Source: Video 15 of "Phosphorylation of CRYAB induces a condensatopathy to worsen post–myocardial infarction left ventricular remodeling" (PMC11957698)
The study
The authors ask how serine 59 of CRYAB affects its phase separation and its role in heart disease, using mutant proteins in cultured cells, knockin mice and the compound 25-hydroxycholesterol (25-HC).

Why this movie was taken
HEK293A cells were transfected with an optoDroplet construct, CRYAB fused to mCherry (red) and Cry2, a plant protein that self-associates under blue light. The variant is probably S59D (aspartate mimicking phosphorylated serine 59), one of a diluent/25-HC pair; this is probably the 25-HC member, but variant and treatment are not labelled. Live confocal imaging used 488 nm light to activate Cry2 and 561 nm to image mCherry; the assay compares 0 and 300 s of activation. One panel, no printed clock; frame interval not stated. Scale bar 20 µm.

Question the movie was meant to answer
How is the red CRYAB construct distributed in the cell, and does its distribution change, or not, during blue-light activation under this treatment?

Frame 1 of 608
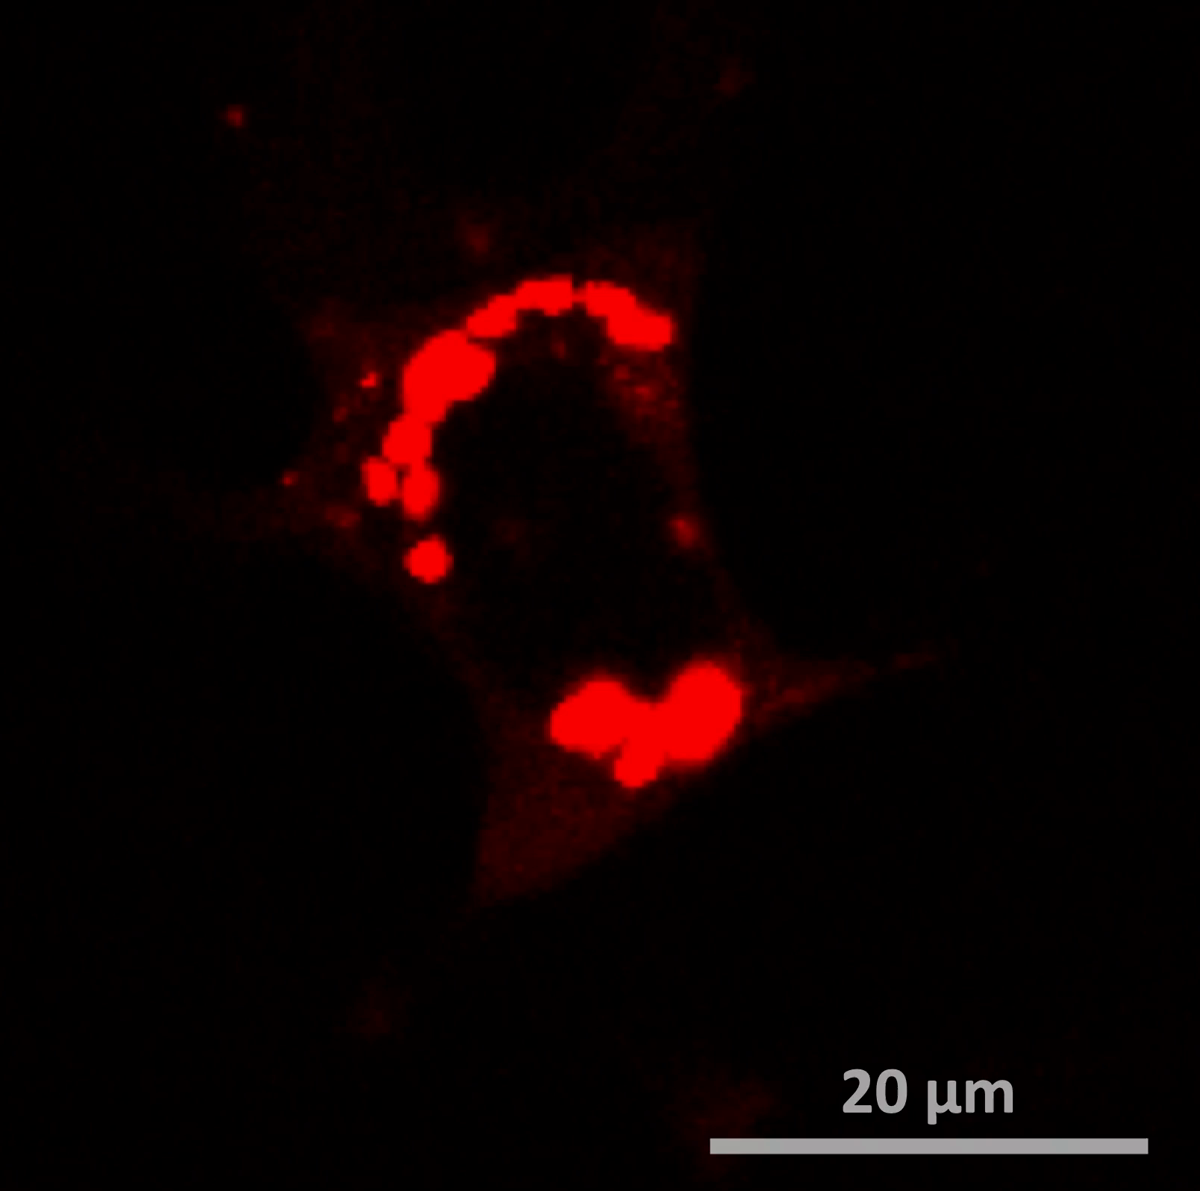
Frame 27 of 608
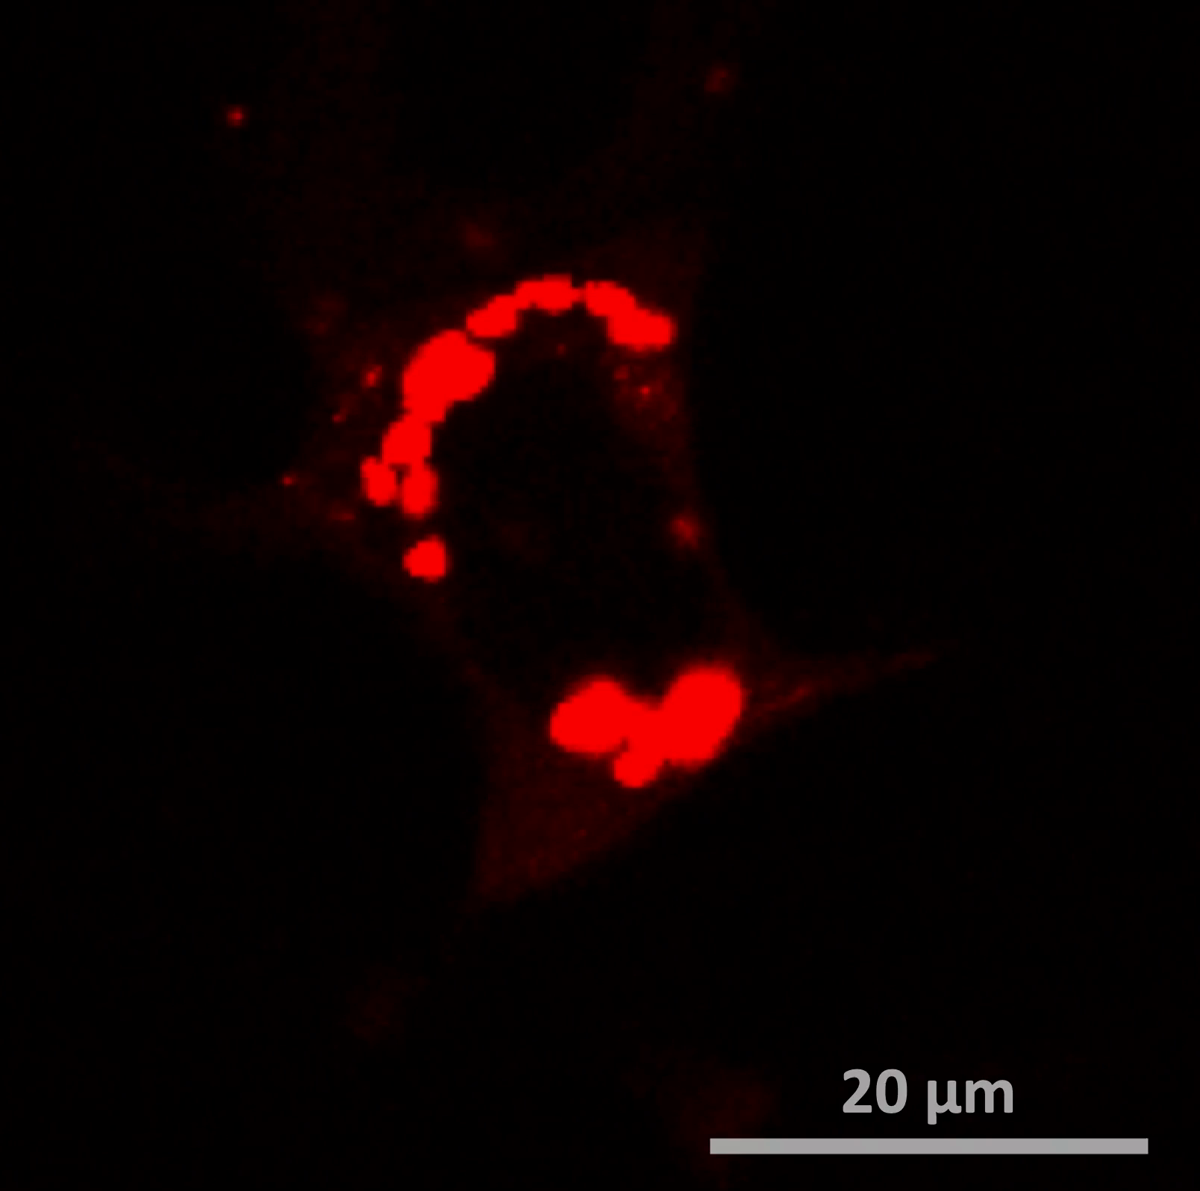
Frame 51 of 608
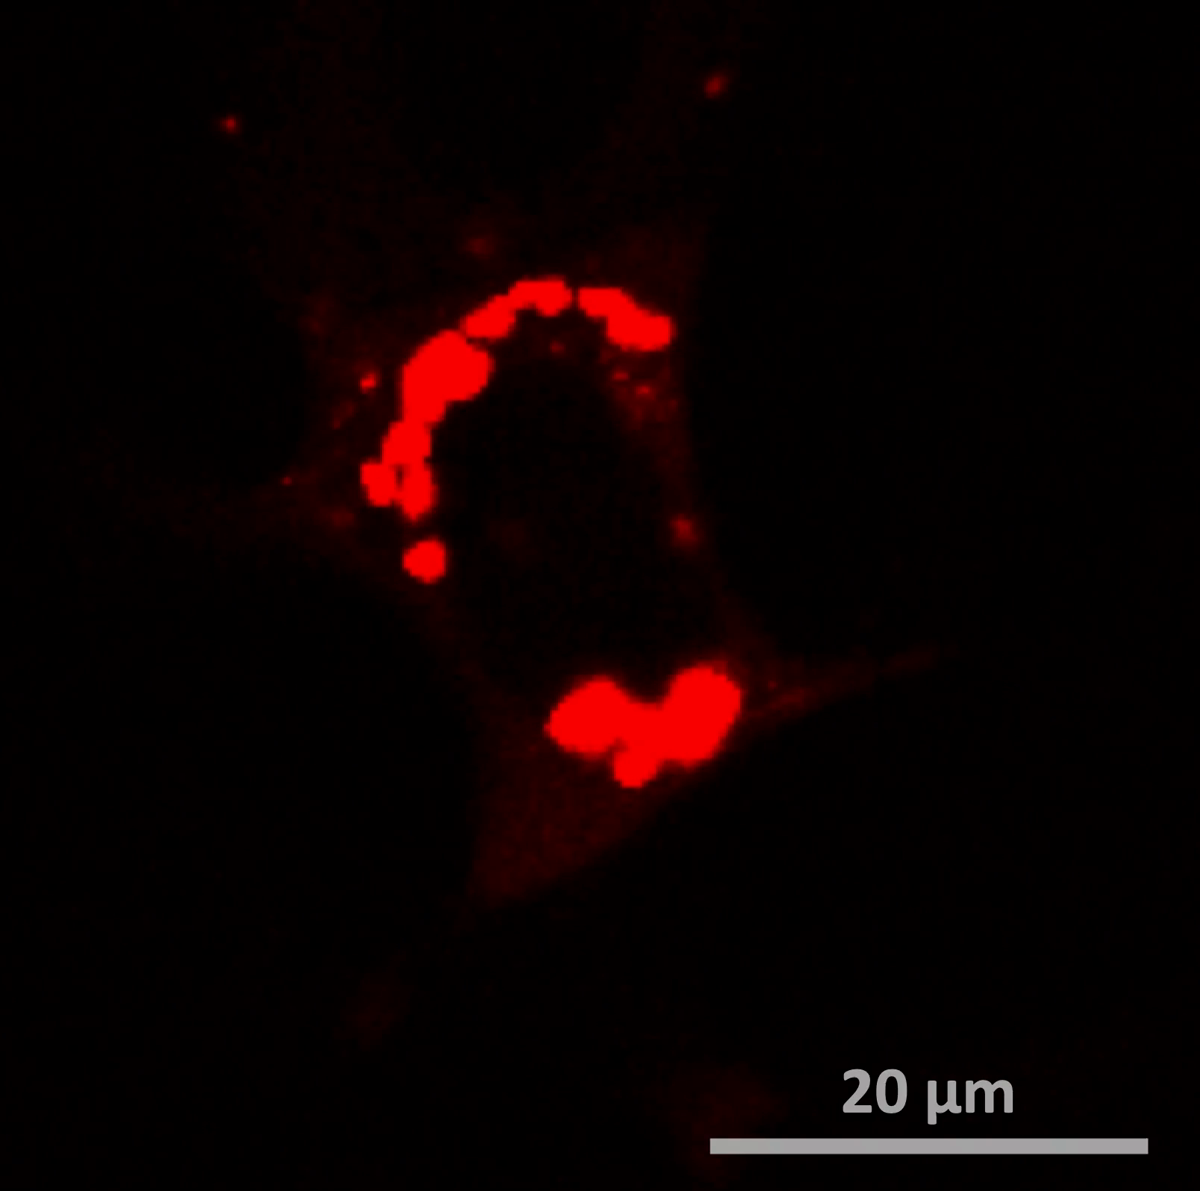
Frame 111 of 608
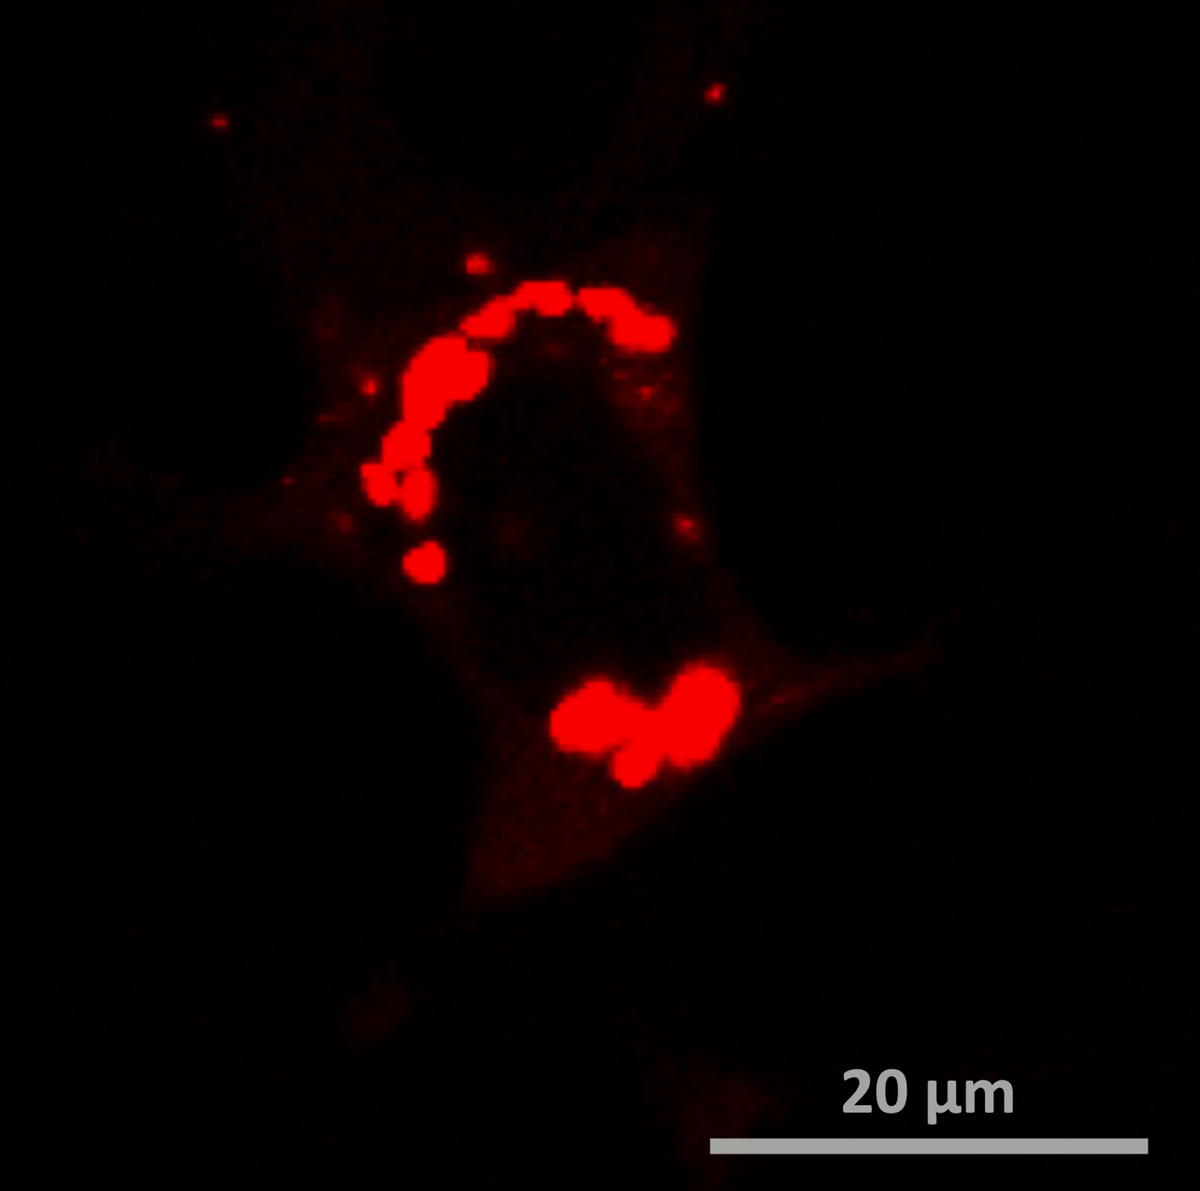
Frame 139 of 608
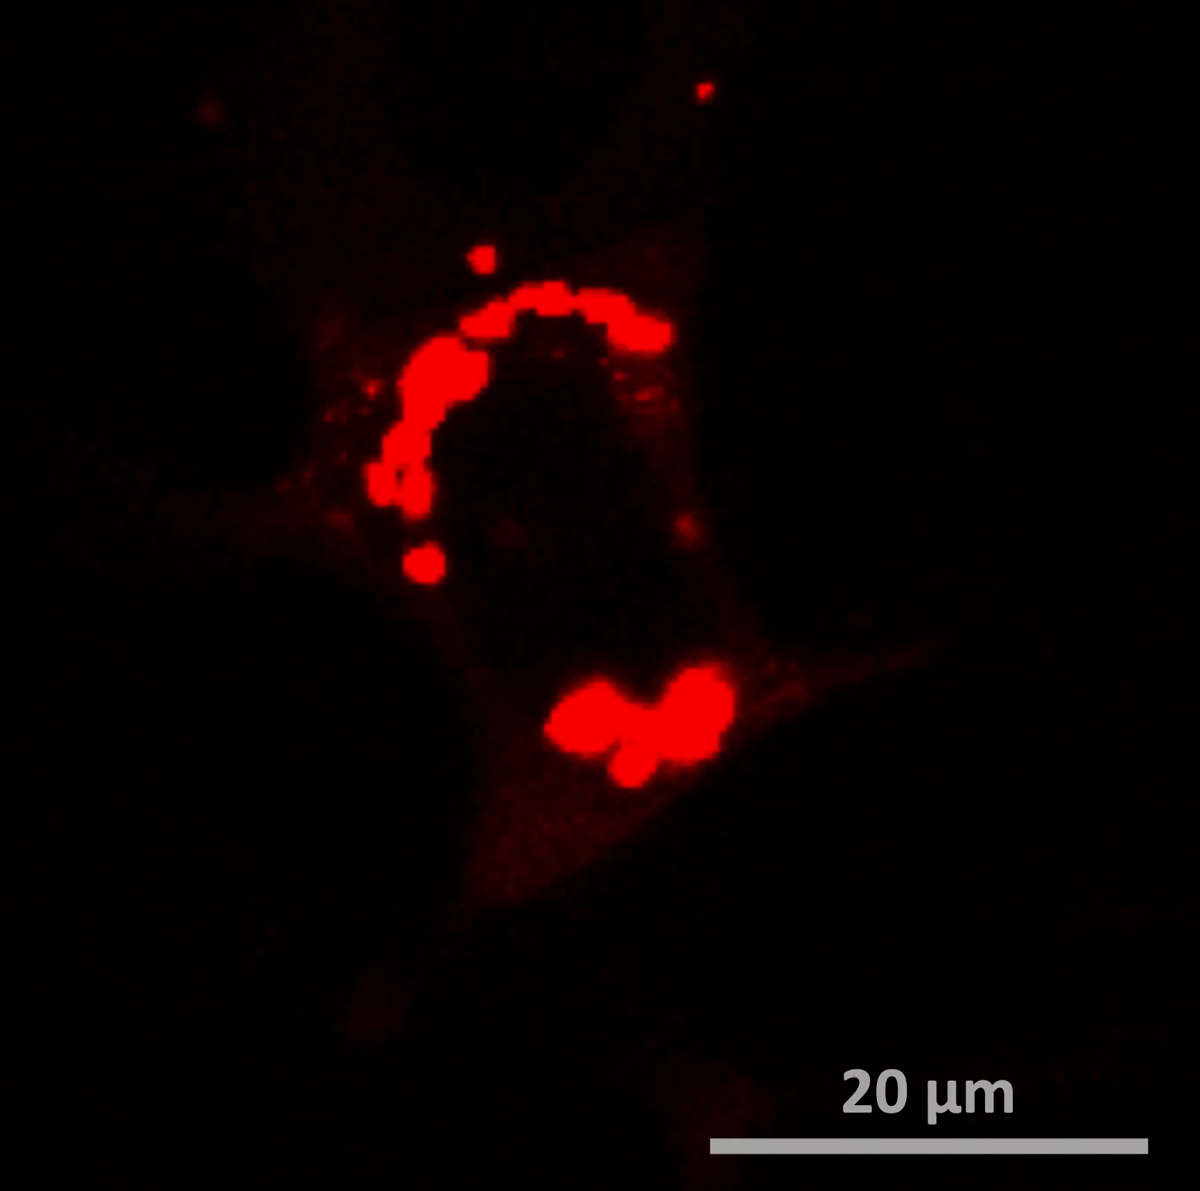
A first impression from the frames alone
The soluble CRYAB pool stays constant and smooth during the assay, so the added Cry2 valency leaves no visible trace. The frames show large bodies already present in the first image. The corner haze keeps its strength (notes: less than about 3% change) and does not become more granular. From established knowledge, extra valency should lower the saturation concentration, which would thin the dilute pool or seed many small droplets; activated Cry2 can also cluster without client condensation. I infer one of four explanations: Cry2 was already activated before frame 1, the remaining pool cannot join condensates, Cry2 is not activated here, or the treatment blocks recruitment. The first explanation would undermine the assay's 0 s baseline for such cells. Saturation hides small gains inside the bodies.

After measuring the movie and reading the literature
Blue light leaves mutant CRYAB haze smooth
In this one cell, which already held large clumps of a heart-chaperone mutant, the thin haze of remaining protein did not turn into visible droplets during a blue-light clustering test, which is the negative result the paper already plots.

What cannot be tested comes first. No movie carries an illumination record or a dark lead-in, the bodies are clipped, and no S59D and WT cells are matched for haze. Why the haze does not respond is therefore inference.

The cell carries a perinuclear arc of CRYAB bodies and a lobed cluster from the first image, with a faint haze between cluster and cell corner. It is the cell in the 25-HC row of Supplementary Fig. S10A.

In this one cell, the corner haze stays smooth. Granularity is 0.070 in the first ten images and 0.073 in the last ten (Spearman 0.17, p = 0.16). Synthetic droplets holding a tenth of the haze would always have been found; those holding 1% would not, and 3-5% only sometimes. The claim is that no large conversion occurs, not that nothing happens.

Constant is only roughly right. The first image is encoded brighter at the start than when re-shown at frames 593-607. Against the re-shown image, haze falls 5-6% in a fixed box and about 10% in the moving corner, while the corner spreads and its summed signal rises about 17%. The haze level is also a weak test: in the FUS control, full of droplets, the dilute median falls only from 12.1 to 10.7 before recovering.

Other movies support this unevenly. After the first-image step, granularity rises 7.6-fold in FUS Video 2 and 2.8-fold in Video 4; it is flat in diluent S59D Video 13. But S59D Video 8 rises 1.25-fold and WT Video 3 only 1.15-fold. My measure does not separate S59D from WT; that difference rests on the paper's counts (Fig. 2H).

I favour, at about 50%, a leftover S59D pool below the light-driven threshold beside slowly exchanging bodies (Fig. 3). 25-HC is an unlikely cause because Video 13 is as flat. A general pre-activation fault is unlikely: FUS and the domain constructs start diffuse or nearly so (Fig. S5), and S59D aggregates without Cry2 (Fig. 2B). WT Video 3, already granular at frame 1, keeps that rival alive. Failed activation in this recording and small recruitment also remain open. One dot brightens three-fold over frames 99-121, by focus or growth.

The paper states that S59D abolishes light-induced condensates and plots no change with 25-HC (Fig. S10B). What is left is an unplotted detail of a reported negative, so I score it low.

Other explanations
1. Cry2 not effectively activated in this recording (about 20%). For: Methods give 488 nm at 10% power but no per-movie record. Against: Videos 2 and 4 respond under the nominally same protocol. Untested for this dish.

2. Cry2 already activated before frame 1 (about 12%). For: bodies at frame 1, no dark control shown, and WT Video 3 is already granular in its first image (0.48). Against: FUS has no droplets at frame 1 and the first counted at about frame 81; the three CRYAB domain constructs are near-diffuse at 0 s in Fig. S5; S59D aggregates also form in GFP fusions without Cry2 (Fig. 2B).

3. 25-HC blocks recruitment (about 3%). Against: diluent S59D is as flat (Video 13; S10B).

4. Small recruitment into clipped bodies, or droplets below my detection limit (about 15%). For: -5 to -10% local haze; droplets holding 1% of haze, and some at 3-5%, would be missed; Video 8 rises slightly. Against: summed corner haze rises and neighbouring pools are flat. Bleaching or thinning of the spreading edge would also lower local haze.

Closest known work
Nearest: PMC11957698 (source, opened): same cell, same negative result. Left as new: only the haze level and texture with a detection limit, in one cell.

PMC13604679 (opened): optoDroplet assay of the Sgs1 N-terminus; Cry2 alone diffuse, FUS condenses, basal accumulation kept apart from light-induced condensation. Same assay and controls; different, light-responsive protein.

PMC10039050 (opened): alphaB-crystallin-GFP puncta with almost no FRAP recovery in lens cells. Same solid-body idea; no light assay and, in the passages read, no S59D.

PMC13287201 (opened): review; phosphorylation at S19, S45 and S59 breaks up large HSPB5 oligomers; no light assay in the passages read.

PMC3152574 (abstract only): alpha-synuclein aggregates over 80% immobile beside a mobile pool; analogous, different protein.

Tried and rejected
- Fast haze thinning at light onset (12% at image 2): rejected. Image 1 re-shown at the end is encoded dimmer, and FUS Video 2 shows a 15.8 to 12.0 step before any droplet.
- My first wording that WT Video 3 responds clearly (0.48 to about 0.83-1.03): withdrawn. Part is the first-image step; afterwards the rise is 1.15-fold.
- My first wording that both S59D movies are flat: withdrawn. Video 8 rises 1.25-fold.
- Global puncta counter: noise-dominated in dim movies and failed on FUS; replaced by fixed regions.
- Whole-cell granularity in the main movie rose 0.34 to 0.43; not used because it includes body edges, existing dots and the encoding step, but it does go against "smooth" for the whole cell.
- Brightening dot as a light-induced droplet: single event, faintly present from frame 1, focus not excluded.

